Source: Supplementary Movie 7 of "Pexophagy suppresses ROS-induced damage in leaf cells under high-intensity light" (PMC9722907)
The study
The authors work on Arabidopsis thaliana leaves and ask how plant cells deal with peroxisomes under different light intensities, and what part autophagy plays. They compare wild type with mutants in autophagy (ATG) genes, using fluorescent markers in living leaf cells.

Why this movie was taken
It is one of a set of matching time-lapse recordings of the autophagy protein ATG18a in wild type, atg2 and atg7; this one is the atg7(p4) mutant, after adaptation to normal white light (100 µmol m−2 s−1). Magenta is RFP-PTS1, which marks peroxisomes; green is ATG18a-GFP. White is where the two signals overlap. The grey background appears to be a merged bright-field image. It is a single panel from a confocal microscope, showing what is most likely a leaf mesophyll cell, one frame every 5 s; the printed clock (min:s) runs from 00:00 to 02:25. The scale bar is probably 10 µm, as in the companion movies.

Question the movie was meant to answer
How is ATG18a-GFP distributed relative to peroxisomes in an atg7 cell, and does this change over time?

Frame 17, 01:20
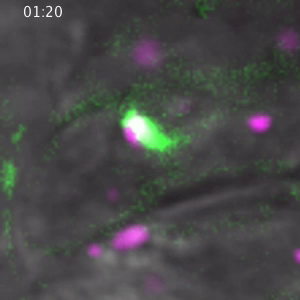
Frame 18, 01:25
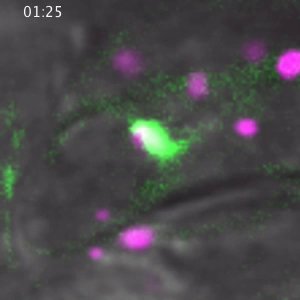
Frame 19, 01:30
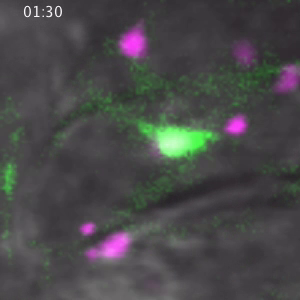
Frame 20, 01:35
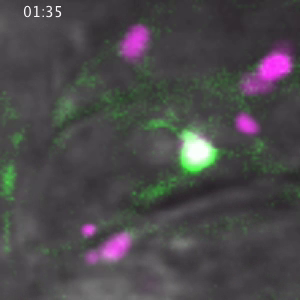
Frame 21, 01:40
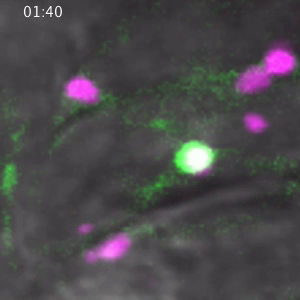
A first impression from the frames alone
A long ATG18a lobe becomes a compact, one-sided cap and does not reappear. Seen: at 01:20-01:30 ATG18a forms a bulky lobe projecting well beyond the peroxisome. At 01:35 the labelled body is compact and roundish, and it stays so through 02:25 with a smooth ATG18a margin. The notes explain the change by an end-on view. That requires the long axis to stay pointed through depth for about 50 s, even though the bare edge shows the body still rocking. Inference: flexible membrane may have folded back or rounded up against the peroxisome, so an atg7 site might still reshape without ATG8 conjugation. A long-lasting end-on view or a relaxing soft aggregate remains possible.

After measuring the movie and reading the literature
Stretched autophagy-protein patch looks compact once peroxisome stops
In one plant cell lacking ATG7, a single patch of the autophagy protein ATG18a looked drawn out while its peroxisome group moved and compact once the group stopped, but one flat optical slice cannot tell a real change of shape from a change of view.

This rests on one object in one atg7 leaf cell, and none of five companion movies repeats it. The tests that would settle it (z-stacks, unsaturated green, electron microscopy) cannot be run here.

A group of peroxisomes carries a bright ATG18a-GFP body. The first reader saw a long lobe at 01:20-01:30 become a compact, one-sided cap from 01:35. In two dimensions the change is real: Feret length falls from about 55 px (2.2 µm) to 38-41 px and aspect ratio from 2.2 to 1.3-1.4, mostly within one 5 s step, at every threshold tried. But the body was already fairly compact on re-entry at 01:05 and lengthened during travel. The one-sided look starts at about 01:45-01:50, since almost no bare peroxisome shows at 01:35-01:40. A thin tail meets the body again at 01:45.

What it means is unresolved. Around the change the group stops, and its peroxisome comes back into focus after a 40% loss of signal. The tips taper into faint cytoplasmic strands. Green is clipped, so thickness is unreadable. I favour a soft body drawn out in transport and relaxing near arrest, mixed with a change of section (inference, about 55%).

Several measurements go against a simple version. The body is long at 01:20 and at 00:15-00:25 while its peroxisome is nearly sharp, so defocus is not required. Speed does not set length: at similar speeds the body is long at 01:20 and compact at 01:35, and the first run shows no relation. Five-second sampling cannot order rounding and arrest.

A rigid rod turned end-on should keep about half its area; 0.89 remained at the switch and 0.74 at rest. A flat sheet or a new focal level could still explain it. Wrapping of the peroxisome is poorly supported, because its bare edge opens after rounding, though it narrows again in the last two frames. Smear and channel delay fail as sole causes.

Wild type shows a thin ring and atg2 a granular cloud. The atg7 FRAP movie shows a pointed ring on strands. The atg7 FYVE crescent keeps its length while its brightness jumps.

The paper already says ATG18a structures in atg7 pass from dot to cup to ring; its legend says only that the surrounded aggregate moves, and Supplementary Fig. 10 does not show a lobe rounding. What is left as new is one unreported episode. Membrane folding, strand pulling and independence from ATG8 conjugation are untested.

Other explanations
1. Pure tilt or section change of a rigid body (about 25%). For: defocus at frames 18-19 and GFP in section falling from 303k to 197k. Against: a rod of circular cross-section seen end-on should keep 0.41-0.56 of its side-view area; observed is 0.89 at frame 20 versus 19 and 0.74 at rest versus lobe, and equivalent diameter at frame 20 (35.2 px) matches constant-volume rounding of frame 19 (34.6 px). Measurement against rounding: by rest the equivalent diameter has dropped to about 31 px, so volume is not conserved in the section afterwards. A flat sheet, clipping or a new focal level evades the test. An end-on view lasting 50 s is not a strong objection, since a resting body keeps its orientation.

2. ATG18a-marked phagophore folding back or wrapping (about 10%). For: authors report dot-to-cup-to-ring change in atg7. Against: bare surface opens after rounding (0-2 px at frames 20-21, mostly 138-164 px at 23-28). It does shrink again in frames 29-30, which leaves late wrapping or rotation open. No rim is resolved because green is clipped.

3. Relaxing protein condensate as the sole cause (about 7%). For: smooth round outline. Against: none decisive; fast FRAP exchange in other atg7 cells argues against a static solid but not a liquid-like body.

4. Motion blur or channel lag (about 3%). Against: fastest frames 8-9 (~36-44 px/frame) are short (Feret 32, 27), and offset does not scale with velocity (-2 px at -36; +9.7 at +9.2 px/frame). Measurement for it: in frames 15-30 offset does correlate with velocity (rho = 0.78), and green leads in both travel directions. Lag cannot stretch a body within one channel.

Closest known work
PMC9722907 (source, opened) is the nearest: same mutant, marker and movie, and it already claims that ATG18a structures change shape in atg7. It describes progressive wrapping, not loss of a lobe. Left as new: one unreported lobe-to-compact episode timed with arrest, cause untested.

PMC10338037 (opened, passages): in C. elegans, initiation and phagophore extension look normal with non-lipidated LGG-1(G116A). Same idea that lipidation is dispensable for early steps; differs in organism, in retaining LGG-2, and in using puncta counts rather than live shape.

PMC12013414 (opened, passages): mammalian ATG8s are needed for initial steps of autophagosome formation, with the debate reviewed; bears on plausibility only.

PMC10148235 (abstract only): Atg2/Vps13 lipid transfer and autophagosome dynamics in yeast.

PMC3928829 (abstract only): in Drosophila Atg7, Atg8a and Atg2 mutants Atg9 accumulates on Ref(2)P aggregates, so early factors persist at stalled sites.

No paper found describes an ATG18a lobe rounding on transport arrest; the search covered open PMC titles and abstracts only.

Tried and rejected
Motion smear and channel lag as the sole cause: rejected by short shapes in frames 8-9 and lack of consistent scaling, although frames 15-30 alone do correlate (rho = 0.78). Bleaching or gain change: rejected by steady left-edge green. Threshold choice: change holds at 150, 200 and 240. Duplicate frames: none. Rigid rod end-on: disfavoured, not excluded. Speed as a simple cause of length: not supported (frames 2-9; frame 17 vs 20). Focus as the sole cause of length: not supported (frames 4-6 and 17 are long yet sharp). Control for whole-field signal jumps: in Movie 11 the FYVE crescent goes from 55 to 1878 px in one 5 s step, and the unrelated green patch is also brighter afterwards; its length stays 76-82 px in frames 11-34, so such jumps did not there create a lobe. Movie 9: pointed ring, aspect ratio 1.18-1.31, Feret 85-94 px after the first post-bleach sample, no lobe.

